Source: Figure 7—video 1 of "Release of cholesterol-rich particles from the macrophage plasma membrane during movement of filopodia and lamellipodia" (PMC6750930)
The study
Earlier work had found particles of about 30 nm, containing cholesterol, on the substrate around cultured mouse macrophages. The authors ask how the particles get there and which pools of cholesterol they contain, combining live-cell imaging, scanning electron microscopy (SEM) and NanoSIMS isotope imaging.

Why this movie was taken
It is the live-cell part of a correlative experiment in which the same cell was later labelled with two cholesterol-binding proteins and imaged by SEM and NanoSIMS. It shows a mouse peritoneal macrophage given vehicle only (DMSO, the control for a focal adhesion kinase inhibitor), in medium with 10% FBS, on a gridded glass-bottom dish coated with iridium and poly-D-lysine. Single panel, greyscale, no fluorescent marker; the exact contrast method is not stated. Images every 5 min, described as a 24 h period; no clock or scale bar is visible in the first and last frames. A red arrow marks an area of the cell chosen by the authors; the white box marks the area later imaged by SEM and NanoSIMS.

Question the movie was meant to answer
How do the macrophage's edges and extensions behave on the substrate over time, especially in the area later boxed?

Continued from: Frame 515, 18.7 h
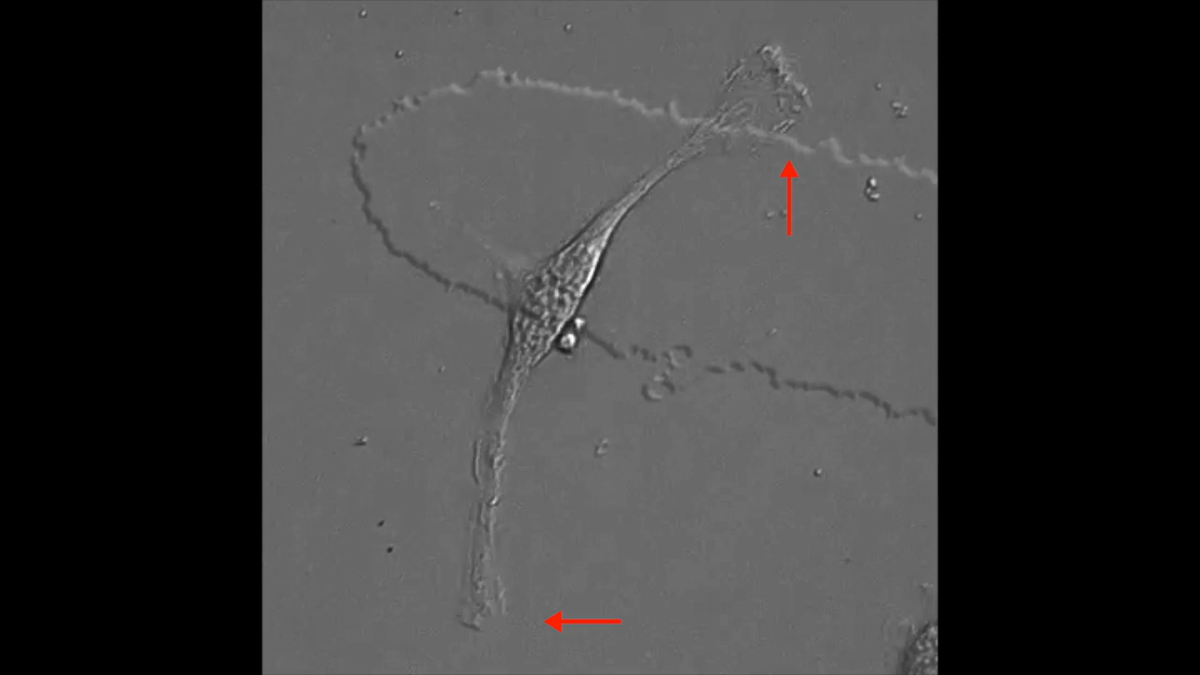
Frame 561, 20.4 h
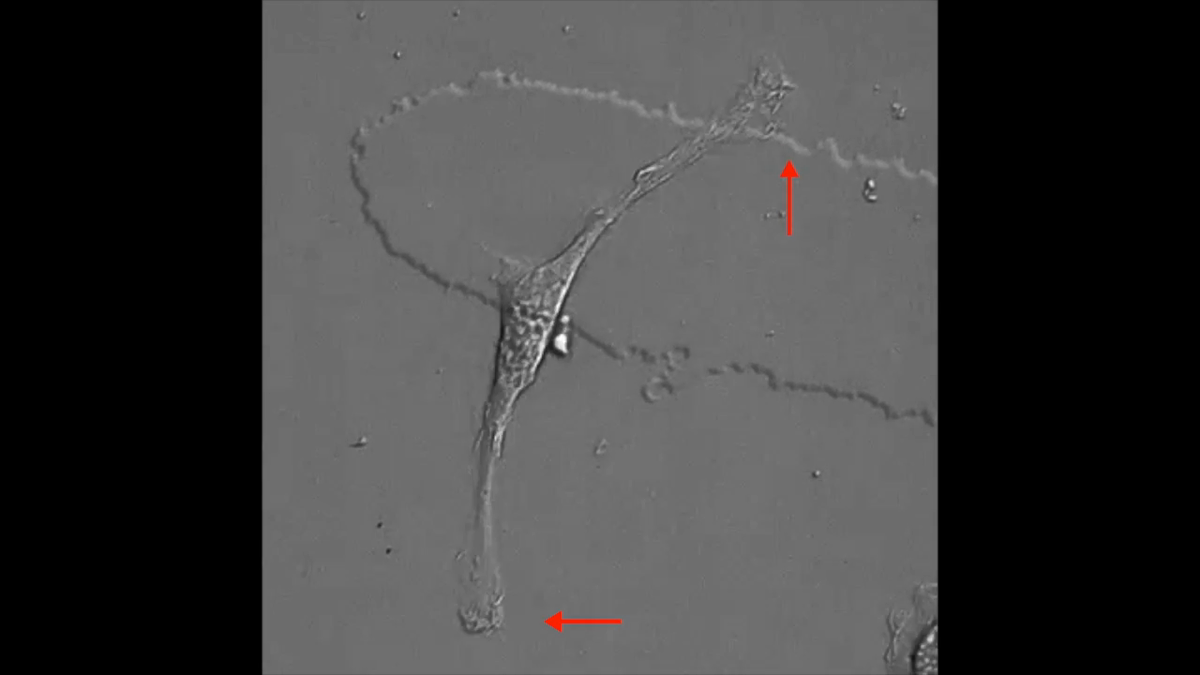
The macrophage keeps both tips on old ground while the cytoplasm behind them comes and goes. The ruffle-tipped arm widens into parallel ridges at 19.2 h and fills its patch as a fan with ridged margins by 19.5 h. At 19.8 h thick cytoplasm has drawn back to mid-arm, leaving the patch as a compact ruffle beyond a faint film. It re-enters the patch at 20.0 h, leaves it faint in the next image and has rejoined it by 20.4 h, so filling and emptying can each take about one imaging interval. This again favours attached, living membrane over residue.

The fringed arm's foot ruffles at 18.9 h, then shrinks slightly short of its limit. By 20.4 h it is a cup-shaped ridged foot although thick cytoplasm ends near the arm's base, so local actin assembly probably suffices here too.

The side protrusion ruffles sharply at 19.2 h, has collapsed by 19.3 h and returns briefly at 19.5 h. A dotted streak stays at its old corner whether or not the sheet is there, so it is a persistent retraction fibre or residue. The captured particles move toward the ruffle-tipped arm at 19.1 h and return by 20.4 h, probably partly carried with the body.

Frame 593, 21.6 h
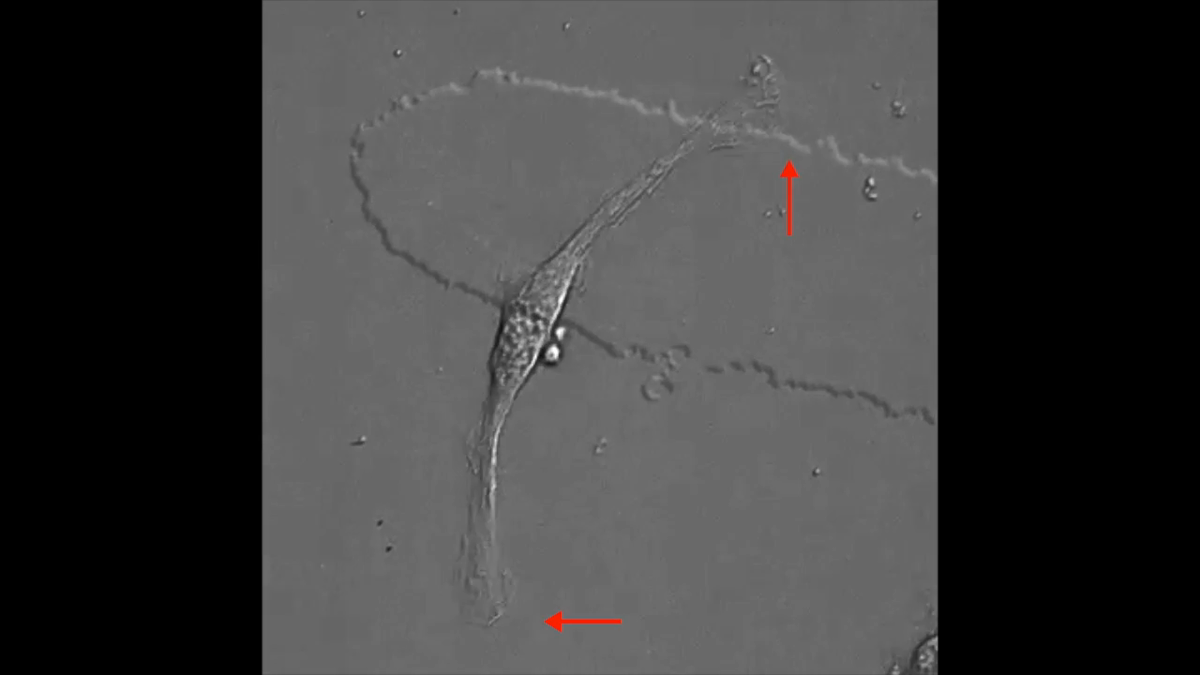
The macrophage again lets cytoplasm drain from the ruffle-tipped arm, while membrane at and around its tip keeps ruffling. At 20.7 h the thick cytoplasm has drawn back to mid-arm, yet the patch beyond is a compact ruffle. The arm refills by 20.9 h, and by 21.2 h it ends in two ridges that stop short of a faint patch. By 21.4 h a film with fine ridges spans that gap and the patch folds into a compact ruffle, smaller but still present at 21.6 h. Local actin assembly in attached membrane remains the best explanation, though the film could also hide residue.

The fringed arm's cup-shaped foot hollows to thin margins by 20.7 h, rebuilds, then opens into a ridged loop around a thin film at 21.4 h. Within about 10 min the loop fades to a streaky film ending near the old limit, so these edge ridges are short-lived even where the tip holds. Whether their disappearance leaves particles behind cannot be seen.

The side protrusion ruffles sharply at 20.9 h, then mostly withdraws as the body slims. The captured particles stay on the margin, shifting only slightly toward the fringed arm.

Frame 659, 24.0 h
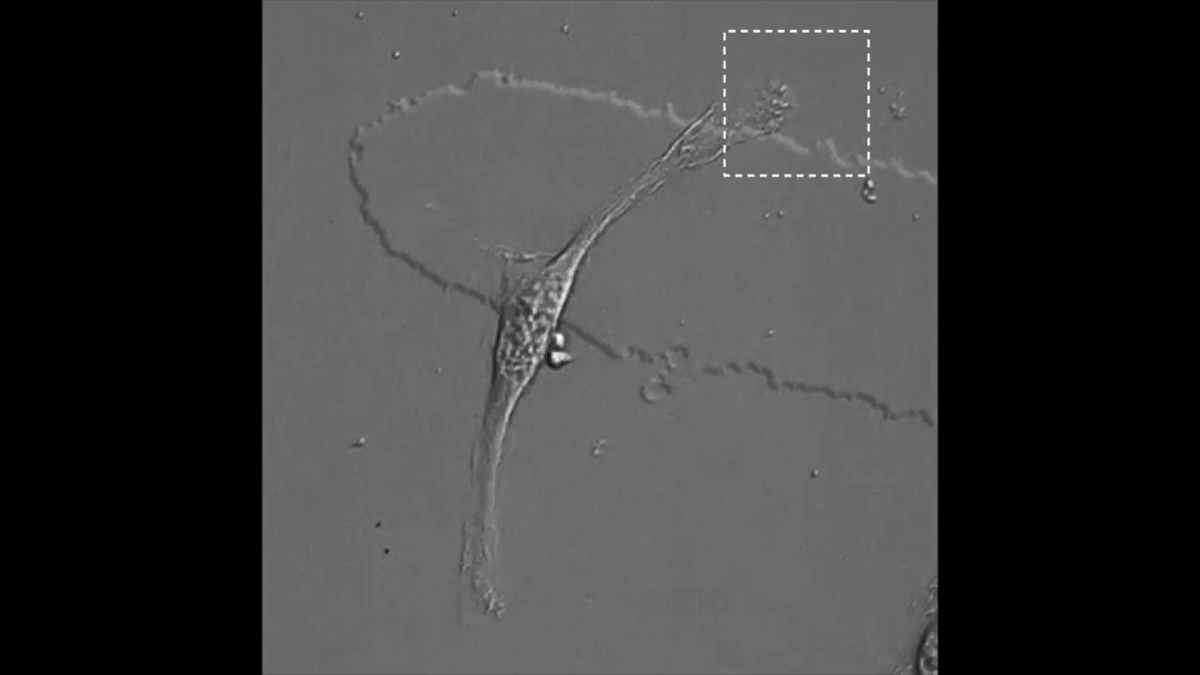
The macrophage ends the recording still working the same ground, and the authors' box now encloses the ruffle-tipped arm's far patch. The arm joins the patch at 22.0 h, and the patch spreads into a finely textured sheet at 22.4 h. At 23.1 h thick cytoplasm has drawn back and the patch is only a faint, streaky film. By 23.3 h the patch is ruffled again although the thick cytoplasm ends still nearer the body, so the film had not let go. The arm then returns as a fork: by 24.0 h one branch ends in a pointed corner and another leads into a rebuilt, ruffled patch. Membrane held by adhesions, with local actin assembly, still explains this best.

The fringed arm rebuilds a broad foot by 22.5 h, then slims to a small ridged tip; its reach is now at least 5% of the cell's length shorter than in the first 10 h. A lateral sheet ruffles at 23.5 and 23.9 h and ends as a thin sheet with a ridged edge.

The boxed ground has thus been repeatedly covered and vacated, giving many chances for membrane to be left behind. Whether 30 nm particles remain there, and which cholesterol they carry, needs the SEM and NanoSIMS images.

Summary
The macrophage holds two opposite arms on nearly the same ground for 24 h while cytoplasm moves in and out of them, without net migration. Local actin assembly probably pushes the edges out, and actomyosin contraction probably draws cytoplasm back faster than edge adhesions release. The ruffle-tipped arm thins by 0.4 h and then recovers. At 4.4 h it reaches a compact, ridged tip, by 13.6 h that patch looks isolated, and at 13.8 h and 16.9 h cytoplasm re-enters it, which favours thin, attached, living membrane. The fringed arm repeatedly builds a foot, as at 1.3, 3.7, 5.2 and 14.2 h, and then hollows to ridged margins around a film, as at 8.5 and 16.9 h; after about 11 h its furthest reach falls back by at least 5% of the cell's length. A sideways lamella comes and goes from one corner. A faint streak there outlasts its withdrawals (6.7–7.1 h) and is still present, dotted, late in the recording. By 24.0 h the boxed patch is ruffled again and the lamella has regrown. Actin, myosin, adhesions and cholesterol were not labelled, so this mechanism is inferred.

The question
The movie answers the behavioural question clearly: the edges extend, ruffle, thin and withdraw repeatedly over nearly fixed ground, sometimes within one image. The file holds only about 220 distinct images for the stated 24 h, so rates are uncertain by about a quarter. In the area later boxed, the tip is present at 0.0 h, compact at 4.4 h, apparently cut off at 13.6 h, rejoined at 13.8 h and 16.9 h and ruffled at 24.0 h; at 23.3 h it ruffles with thick cytoplasm well back. It answers only partly how particles might arise. Lagging edges, faint films and the lasting lateral streak make deposition during withdrawal plausible, and in other cells retracted lamellipodia leave retraction fibres that carry cholesterol-rich microdomains [PMC11081009]. No release is visible, however, and 30 nm particles and cholesterol pools cannot be seen. One control cell also cannot show whether focal adhesion kinase matters.

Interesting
First, the far patch ruffles while its shaft is slender (8.7, 10.5, 17.2 h) or drawn back (20.7, 23.3 h). Tip actin assembly may be partly independent of bulk cytoplasmic supply. I am moderately confident; labelled actin and membrane in TIRF, with photobleaching across the bridge, would test this and show whether the patch stays connected.

Second, the arms often alternate in filling (2.3–4.4, 5.8–6.9, 12.5–13.6 h) but also drain together (14.8 h). Over the whole movie, texture in the fringed foot and the other arm's shaft is weakly opposed (rank correlation about −0.2 to −0.3, stronger than in nearly all time-shifted comparisons). Shared cytoplasm or tension may couple them loosely. My confidence is low to moderate, since texture is not volume; a cytoplasmic dye, then severing one arm by laser or inhibiting myosin, would test it.

Third, captured particles, two from the start, move between body margins for hours and still jut from the surface from 12.3 to 24.0 h. They may be tethered but not engulfed, moved by cortical flow and partly carried with the body. I am fairly confident of surface attachment, less of the cause; beads with a pH-sensitive dye, tracked with labelled actin, would distinguish uptake from surface transport.

